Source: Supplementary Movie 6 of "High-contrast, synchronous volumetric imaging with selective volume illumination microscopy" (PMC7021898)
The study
Light-field microscopy computes a 3D volume from a single camera snapshot. Conventionally the whole sample is lit (wide-field); in SVIM a scanned light sheet lights only a chosen slab. The authors compare the two in living samples, including the heart of intact, anaesthetised zebrafish larvae 5 days post fertilization.

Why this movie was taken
It belongs to the beating-heart tests. The larvae come from a cross of Tg(kdrl:eGFP), labelling the endocardium, and Tg(gata1:dsRed), labelling blood cells; the colours were filmed separately. This greyscale movie is most likely the endocardium signal. The two panels are unlabelled: probably wide-field on the left and SVIM on the right, each probably an average projection through depth. Heart imaging ran at 90 volumes per second, which fits the printed clock (0 to 533 ms, 49 frames, about 11 ms apart). The scale bar length is not given in the available text. Grid-like patterns can be reconstruction artifacts.

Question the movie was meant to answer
How do images of the beating heart wall compare between the two ways of illuminating the sample?

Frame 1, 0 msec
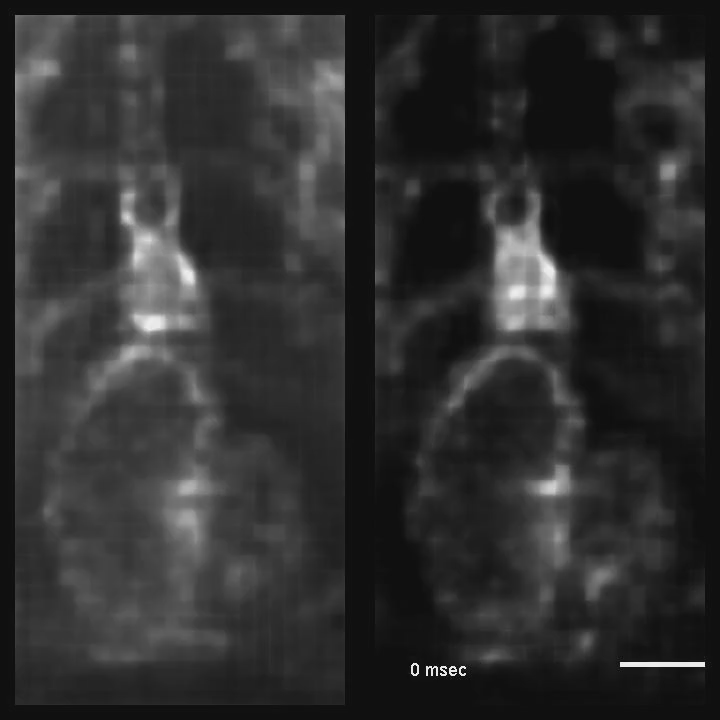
The heart of a 5-day zebrafish larva is a two-chambered pump: the atrium fills the ventricle through the atrioventricular (AV) canal, and the ventricle ejects through the elastic bulbus arteriosus into the ventral aorta and gill-arch arteries. The kdrl:eGFP reporter, most likely the signal here, marks the endothelium and endocardium lining this path. Muscle and blood are unlabelled, so the lining reports wall motion as the contracting myocardium carries it along, and the lumen stays dark. Larval hearts typically beat two to four times a second (PMC8284633, PMC8771564), so 533 ms should span one to two beats.

The ventricle is probably relaxed and well filled: its endocardium forms a large, smoothly arched oval around a wide lumen. Toward the head, the narrower, strongly labelled structure is probably the bulbus, leading to a ring-like vessel junction. The fainter rounded chamber beside the ventricle is probably the atrium, and the intense patch between them fits AV canal endocardium, where valve leaflets form. One frame cannot tell filling from the start of ejection.

The same anatomy appears in both panels, but in the probable SVIM view the ventricular lining stands out from a darker lumen, with less haze from vessels and tissue outside the slab. The test is whether that holds as the walls move.

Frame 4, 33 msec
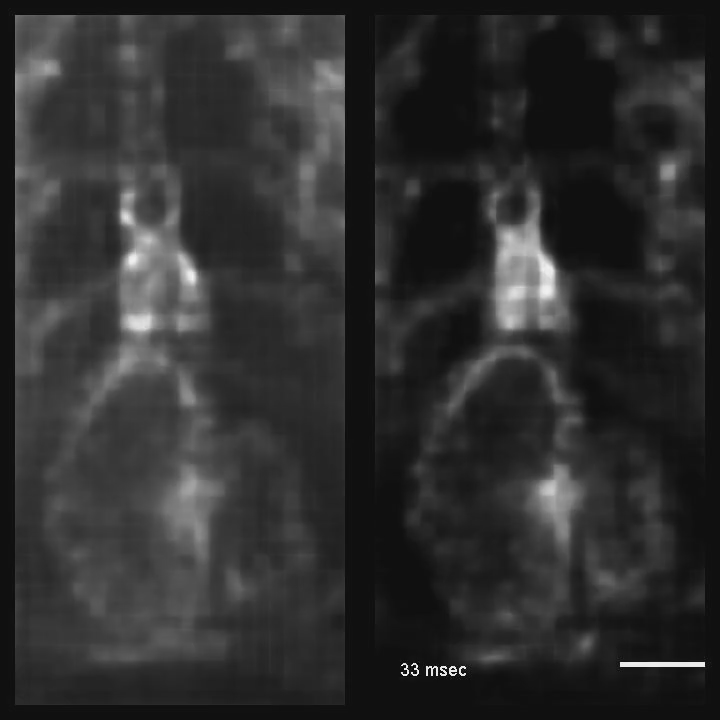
The heart is probably passing from the end of ventricular filling into early contraction. In the probable SVIM view, the AV canal endocardium gathers from a bar and a fainter patch into one compact mass. This fits the cushions or early leaflets coming together as ventricular pressure rises, though tissue shifting through the projected depth could look similar. The neighbouring atrial lining changes from scattered patches to a clearer curved wall around a darker space, as expected if the atrium has finished emptying and is starting to refill. The ventricular outline barely changes, so little blood has probably left yet.

The wide-field heart seems slightly further along: the bulbus base broadens and the ventricle's outflow end tapers toward it, suggesting early ejection into the elastic bulbus. The two recordings may have been made at different times and only roughly aligned in phase. The SVIM view shows the atrial wall more distinctly; in wide-field it stands out from haze with only about half the contrast.

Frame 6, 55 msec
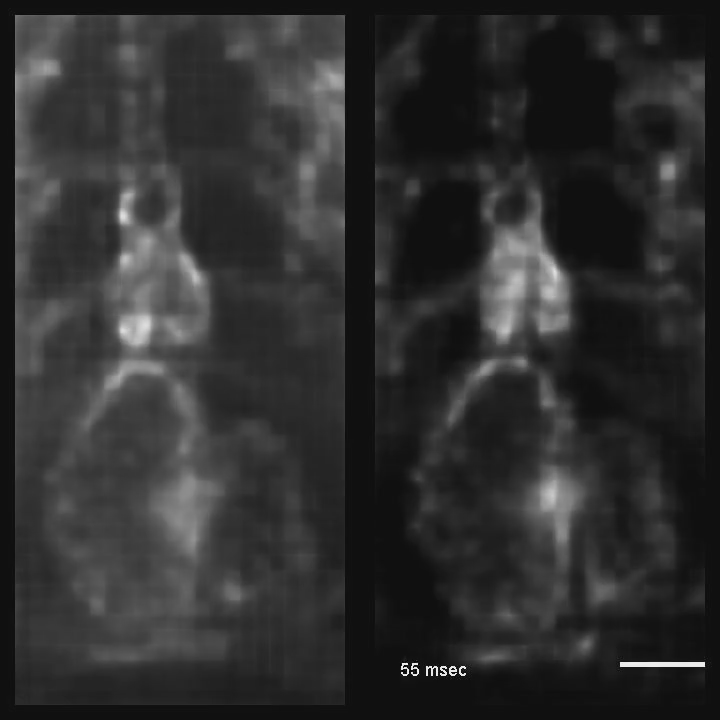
The ventricle is now most likely ejecting, with the bulbus taking up the blood. In the probable SVIM view, bulbus endothelium spreads outward on both sides within 22 ms, making the bulbus about a fifth wider; its lower end lengthens toward the ventricle, and a dark midline gap deepens between two labelled lobes, probably the opening lumen. Meanwhile the ventricle's outflow end draws back from the head and its arch narrows slightly. Contracting muscle probably shortens the chamber along its outflow axis, tugging the bulbus base along while ejected blood distends its elastic wall. The rest of the ventricular outline hardly moves, so most of the stroke is probably still to come.

The AV endocardium stays compact, as expected of a closed inlet, though leaflets are not resolved. The atrium enlarges at the same time: its headward wall and floor move apart and its lumen darkens, fitting refilling behind a closed inlet.

Wide-field shows the same sequence, with a rounder bulbus, supporting its small phase lead. Its bulbus and ventricular arch remain readable, but the AV patch is broader and hazier, so valve motion is harder to judge.

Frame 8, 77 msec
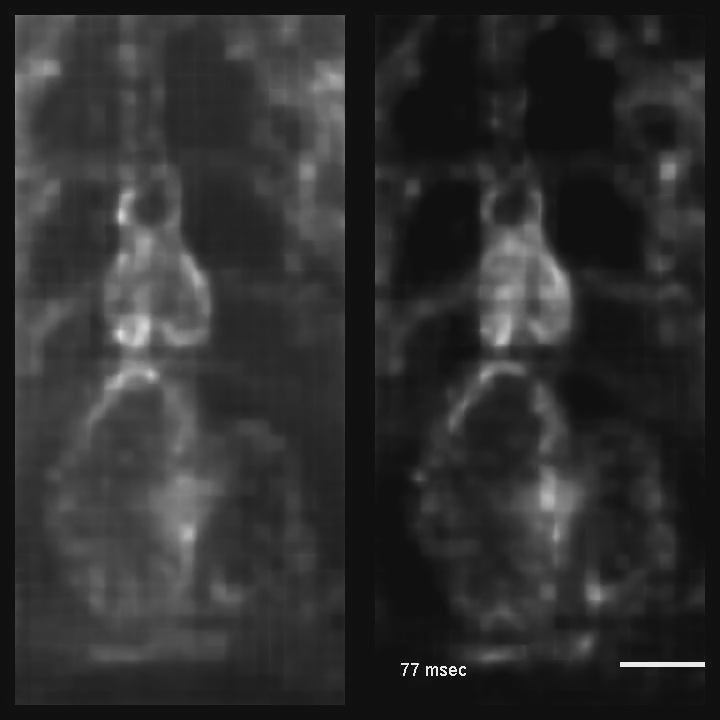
The ventricle is continuing to eject, and its contraction now reaches the wall beside the atrium. In the probable SVIM view, the outflow end draws a little farther from the head and its arch becomes narrower and more pointed, while the lining below the AV canal shifts toward the lumen and breaks from a continuous streak into a thinner, patchy line. Contracting muscle is probably folding this endocardium or turning it partly out of the slab. The opposite wall moves only slightly, so emptying still looks modest and uneven.

The bulbus base rounds and bulges further toward the ventricle, but the bulbus widens little compared with the previous interval. Most of its sideways stretch therefore seems to have come early, with later inflow perhaps balanced by outflow to the gill arches. The AV endocardium elongates slightly but stays in place, consistent with a closed inlet.

Wide-field shows the same outflow narrowing; its AV patch remains diffuse, though a bright point now marks the wall below it.

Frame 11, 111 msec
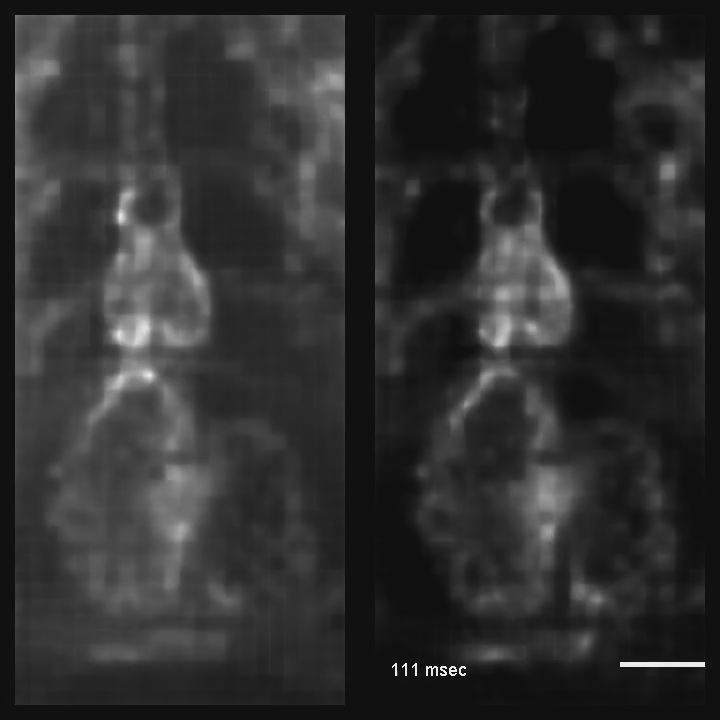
The ventricle is continuing to contract, and shortening now involves the end away from the outflow. In the probable SVIM view, that far endocardium draws toward the head while the outflow end moves back slightly, so the chamber shortens from both ends. The lining also looks thicker and more scalloped along the outer wall and far end, with small dark pockets. At this age the ventricle has muscular trabeculae covered by endocardium, so contraction is probably crowding these folds together, although reconstruction texture could contribute.

Below the AV canal, the ventricular wall moves further inward, and the nearby atrial lining spreads toward it. This fits an atrium refilling into space given up by the ventricle. The AV endocardium becomes broader and less sharp, perhaps as the canal is pulled or tilted; leaflet opening cannot be inferred.

The bulbus keeps nearly the same outline, so its inflow and outflow may be roughly balanced. Wide-field shows the same inward wall movement and also finger-like folds at the far end; its atrial edge can be followed, with more haze.

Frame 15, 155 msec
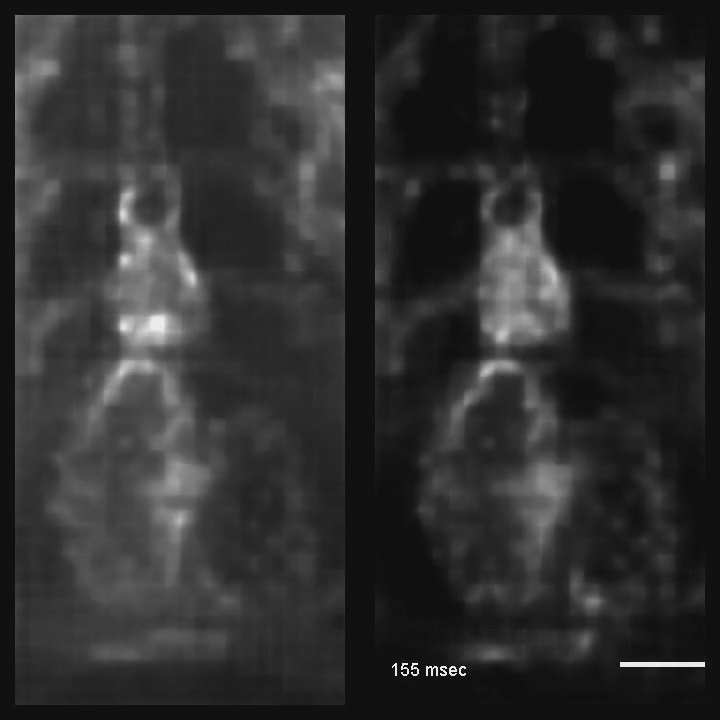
The ventricle is probably near the end of ejection, while the elastic bulbus begins to recoil. In both views the bulbus loses its two-lobed base: the midline gap fills progressively and its sides draw in slightly, most clearly in wide-field. Outflow to the gill arches may now exceed inflow, letting the stretched wall narrow its lumen. The bright bar across the base in wide-field could include outflow-valve endocardium, but leaflets are not resolved.

The ventricle's outflow end, earlier pulled away from the head, now moves back toward it, as expected if tension on the bulbus is easing or the recoiling bulbus is pulling. The ventricle has not clearly re-expanded: its far end stays drawn in, and labelled texture blurs the mid-chamber lumen, probably crowded trabecular folds. The AV endocardium spreads toward this lumen, perhaps through tilting; opening is not established.

The atrium probably keeps filling, more slowly: its headward wall moves a little farther out and its lumen darkens slightly behind a more speckled lining. SVIM still separates its far wall better.

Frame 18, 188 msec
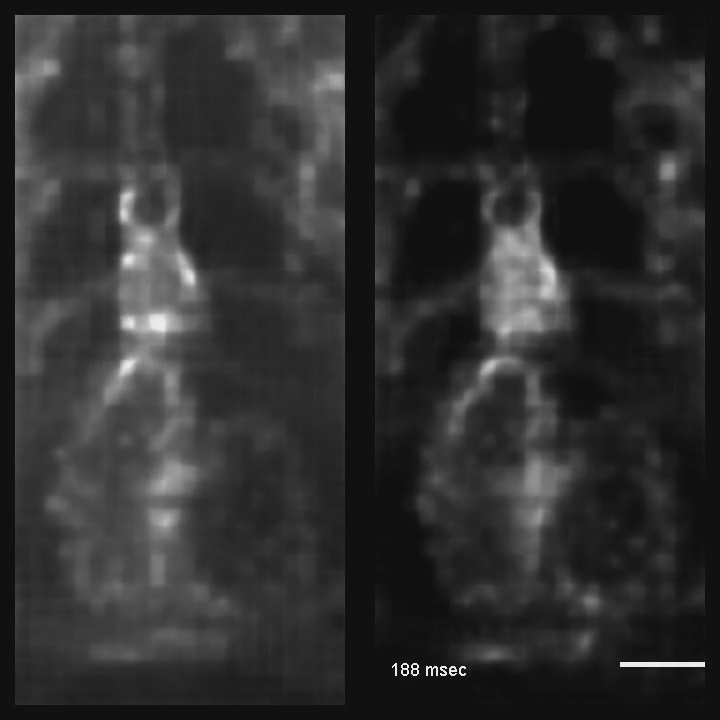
The bulbus is continuing its elastic recoil while the ventricle probably reaches the end of ejection, with its regions out of step. In both views, bulbus endothelium draws up toward the head at its base; its sides also narrow in wide-field. This fits stored wall tension still pushing blood toward the gill arches as inflow fades.

The ventricle's outflow end follows the bulbus headward, and in the probable SVIM view its arch looks rounder without measurably widening, so pull from the bulbus is a likelier cause than relaxation. The wall beside the atrium keeps moving inward, carrying the AV endocardium with it, most clearly in wide-field. Late-contracting muscle, pressure from the filling atrium, or both could drive this; the far end shows no clear re-expansion.

The atrium's dark lumen extends toward the ventricle in SVIM, supporting continued filling. AV opening is still not resolved. Wide-field now also shows pockets along the outer ventricular wall, probably between trabeculae.

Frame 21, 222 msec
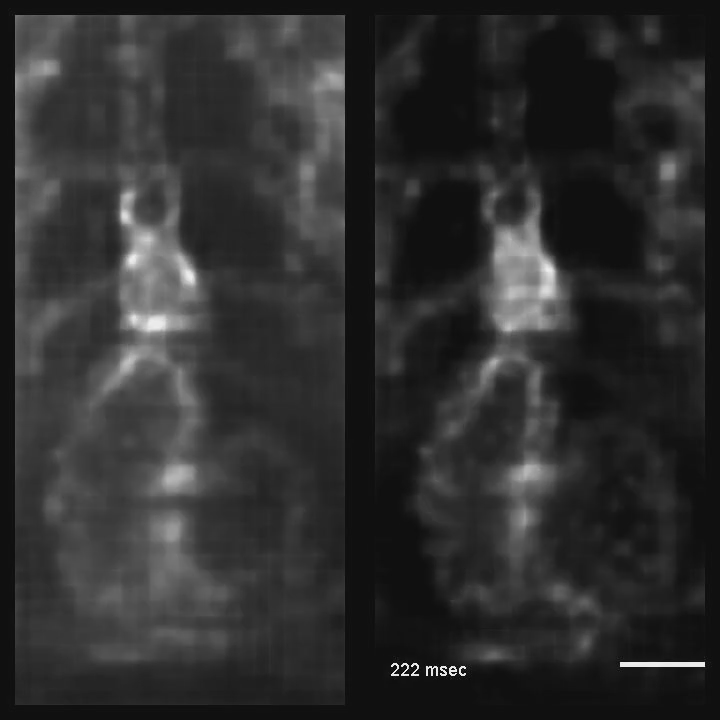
The ventricle is probably turning from contraction to relaxation, with the wide-field recording slightly ahead. There, the lining beside the outflow opens from a kinked, narrow arch into a smooth, wider curve that bows toward the atrium, mostly in the last 11 ms. The pockets along the outer wall fade, as expected if trabeculae are spreading apart, though tissue moving in depth could also hide them. In the same step the headward atrial wall draws inward and the lumen fills with signal, so the atrium is probably starting to empty just as the ventricle gives way.

In the probable SVIM view, the ventricle still looks near end-systole: its outflow arch stays narrow, the outer wall stays scalloped, and the lining below the AV canal has moved further inward as a thin streak, mostly by 211 msec. The atrial lumen extends into the vacated space and is about as large as it gets.

The AV endocardium sharpens into two patches, perhaps opposite sides of the canal. The straight dark gap between them in wide-field may be a reconstruction artifact, so opening remains unproven. The bulbus narrows in both views, consistent with further recoil.

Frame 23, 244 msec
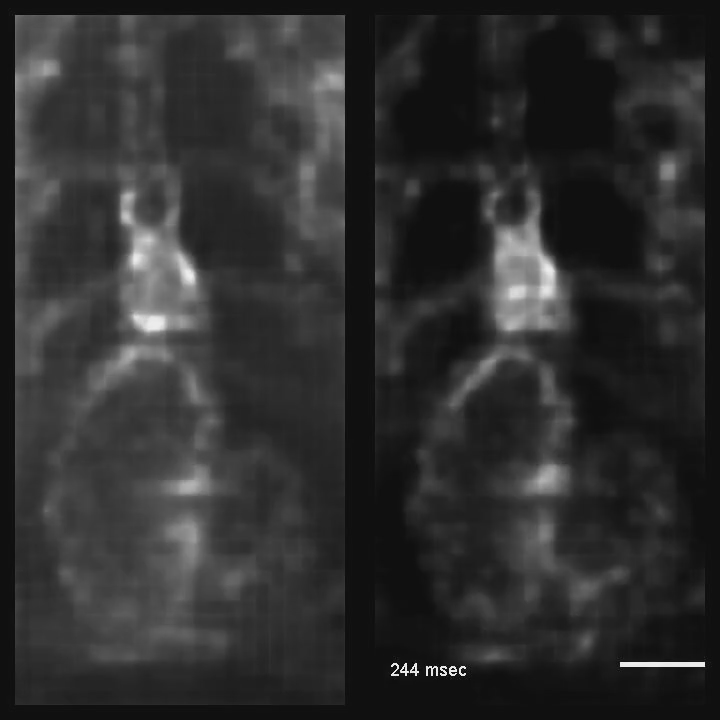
The ventricle has now entered early relaxation in the probable SVIM view too, and blood is probably passing from atrium to ventricle. The ventricular lining begins to spread at 233 msec. By 244 msec it forms a smooth, wider arch near the outflow, while the wall beside the atrium swings back outward, carrying the AV endocardium with it. The outer-wall scallops soften, as expected if trabeculae are moving apart. The far end has regained roughly half its length, so the chamber opens almost everywhere at once.

The atrium loses space as the ventricle gains it: the AV side advances into it, its headward wall draws in, and its floor draws up into a short curved wall. The far atrial lining becomes more broken in both views but stays out. Movement of walls away from the ventricle points to atrial contraction, with ventricular expansion displacing the shared wall at the same time.

The AV patches stay separated by a straight gap that remains level while tissue moves, which strengthens the artifact reading; leaflet opening is inferred only from the filling. The bulbus narrows slightly more, consistent with late recoil. Wide-field remains slightly ahead.

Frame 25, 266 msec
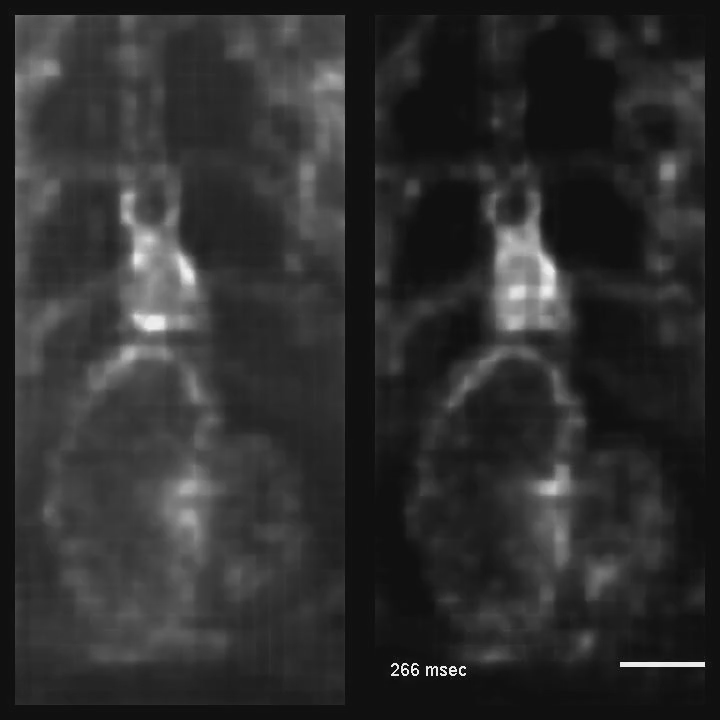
The ventricle is continuing to fill, and the atrium is probably pushing blood in by active contraction. In the probable SVIM view, the far and headward atrial walls draw inward while the lumen shrinks and grows patchy. Its curved floor detaches from the ventricular outline and gathers into a compact clump, as expected of lining crowded by shortening muscle. With the far wall now also moving inward, passive displacement by the ventricle is an unlikely sole cause.

The ventricle's outflow arch widens evenly, the wall beside the atrium shifts farther outward, and the far end finishes extending, so the ventricle is close to its filled outline only about 40 ms after it began to open.

The AV endocardium becomes a thin streak with a short projection into the ventricle. Leaflets swept in by inflow could produce this, but the projection lies along the suspected artifact line. In wide-field the AV patches draw closer while the ventricular outline barely changes; haze leaves the atrial contraction less clear. The bulbus is nearly still, its recoil largely finished.

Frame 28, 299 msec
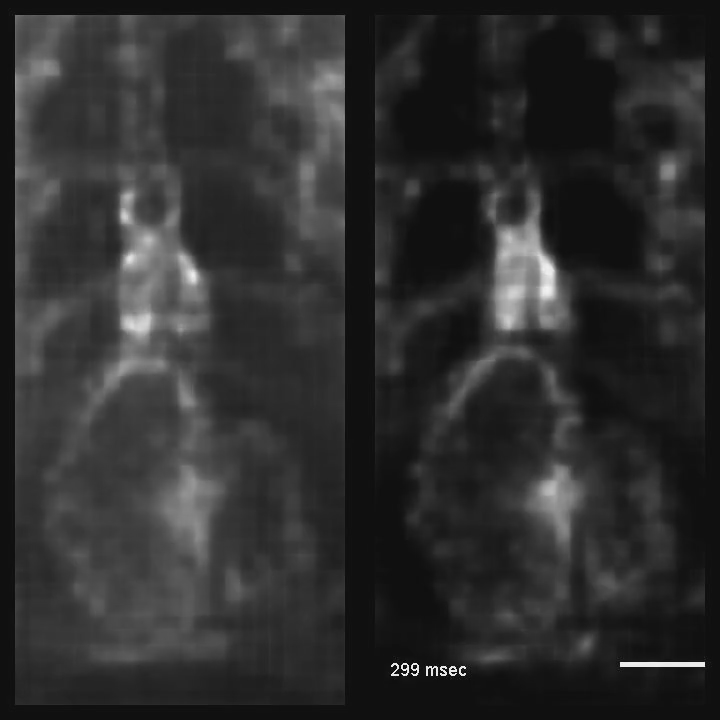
The heart is starting its next beat: the ventricle passes from filling to contraction, first at the inlet and then at the outflow. In the probable SVIM view, the AV endocardium thickens from a thin streak into one compact mass, as expected of cushions or leaflets closing under rising ventricular pressure. The ventricular outline hardly changes, but a midline gap begins to show at the bulbus base, perhaps the first distension. The atrial floor clump loosens into a curved wall around a darker lumen, so the atrium is probably relaxing and refilling.

Wide-field is again ahead. Its AV patches merge first; then, mostly between 277 and 299 msec, the bulbus base widens and splits while the ventricle's outflow end pulls away from the head, marking early ejection.

This state resembles that near 33 msec, giving a period of about 260 ms. The heart is therefore beating nearly four times per second, close to the spontaneous rate of about 4 Hz reported for larvae (PMC8771564).

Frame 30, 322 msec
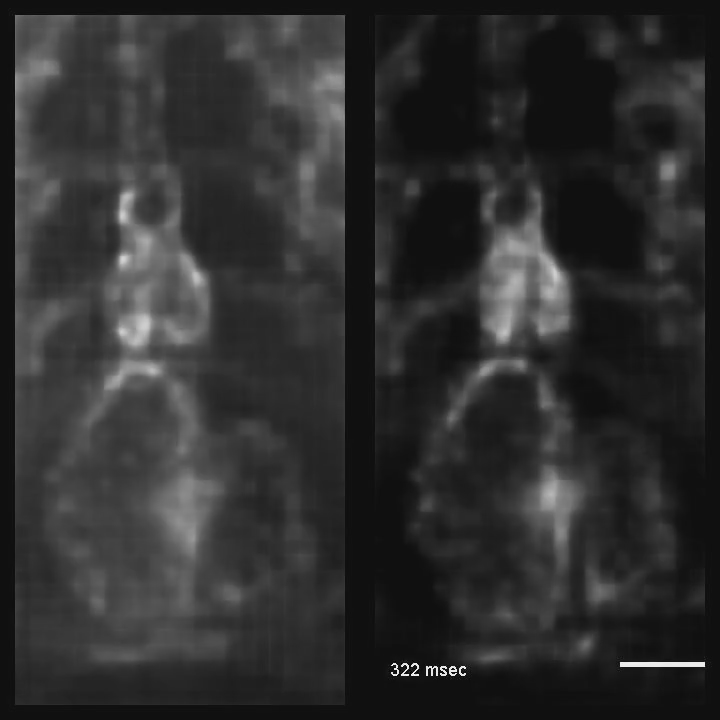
The ventricle is now ejecting its second stroke, and the bulbus distends to receive it. In the probable SVIM view, the ventricle's outflow end draws away from the head mostly by 311 msec. The bulbus endothelium spreads sideways at the same time, chiefly on the side away from the atrium, and its lower end then extends toward the ventricle. The bulbus lining also dims as it expands, as expected if the same labelled cells are stretched over a larger wall. The ventricular arch narrows from both sides, while the outer wall farther along and the far end barely move, so contraction is again most visible first near the outflow.

The AV endocardium loses its bulge into the ventricle and lengthens below the canal, perhaps as contracting muscle pulls on it; closure is still inferred. The atrial floor sharpens, fitting continued refilling.

Wide-field shows a rounder, two-lobed bulbus, keeping its lead. The SVIM sequence matches that near 55 msec, supporting the 260 ms period.

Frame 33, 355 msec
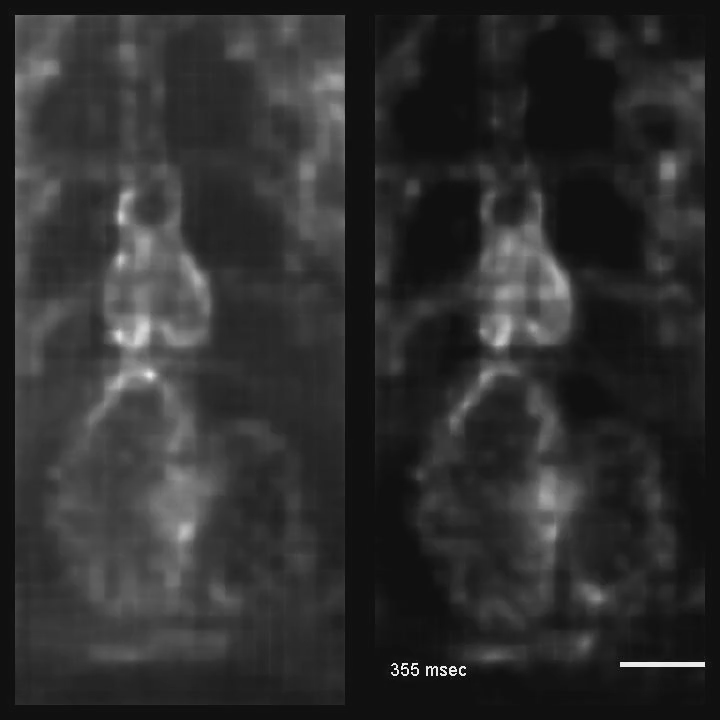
The ventricle is in mid-ejection, and its contraction is spreading from the outflow region to the wall beside the atrium, as in the previous beat. In the probable SVIM view, the outflow arch becomes narrower and more pointed. The lining below the AV canal then moves toward the lumen and, mostly by 344 msec, breaks from a continuous streak into separate spots, probably as contracting muscle folds it. The atrial floor follows toward the ventricle, consistent with the atrium refilling into the vacated space. The outer ventricular wall moves little.

The bulbus hardly widens further, but its base rounds and its lining curls inward on both sides of the midline gap. A faint strand links it to the ventricle. These could be outflow-valve or outflow-canal endocardium under load, though leaflets are not resolved.

Wide-field shows the inward wall movement slightly earlier, and the ventricle's far end is already drawing up. This repeated order suggests a reproducible contraction sequence rather than chance tissue drift.

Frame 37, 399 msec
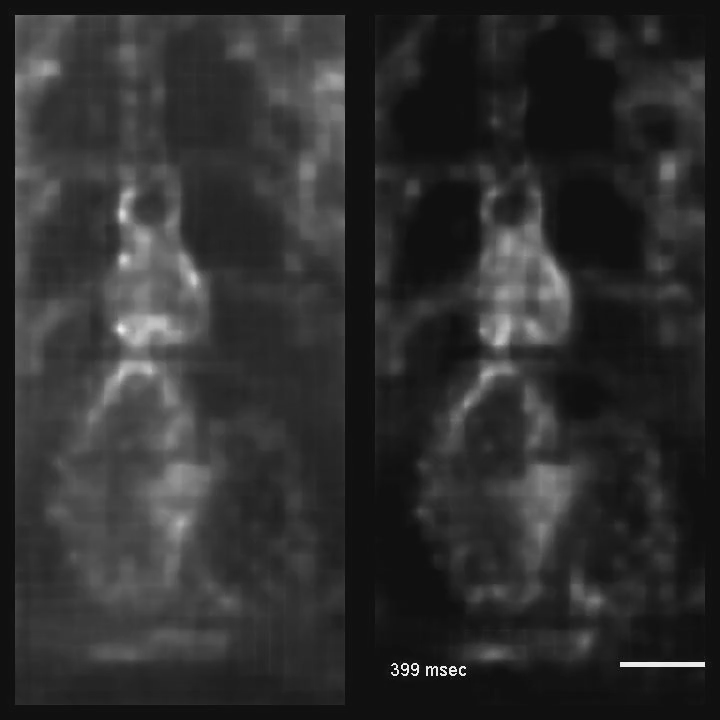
The ventricle is completing its contraction, shortening now at the end away from the outflow, while the bulbus turns from taking up blood to recoiling. In the probable SVIM view, the far-end endocardium draws toward the head, mostly by 377 msec, and condenses into a scalloped line, probably as trabecular folds crowd together. The wall below the AV canal keeps moving inward and the outflow arch stays narrow, so there is no sign yet of ventricular relaxation.

The AV endocardium spreads from a narrow streak into a broad wedge, perhaps as the moving wall tilts the canal. Its straight upper edge probably follows the reconstruction grid, so the shape says little about the leaflets. The atrium probably goes on filling: its lumen darkens, its floor shifts toward the ventricle and its lining becomes dimmer and more speckled, as expected if it is stretched, although movement in depth could contribute.

In wide-field, mainly after 388 msec, the bulbus midline gap closes into a bar as its sides draw in and the ventricle's outflow end edges headward. The SVIM gap only begins to fill, again slightly later. This repeats the first beat's 111–155 msec order.

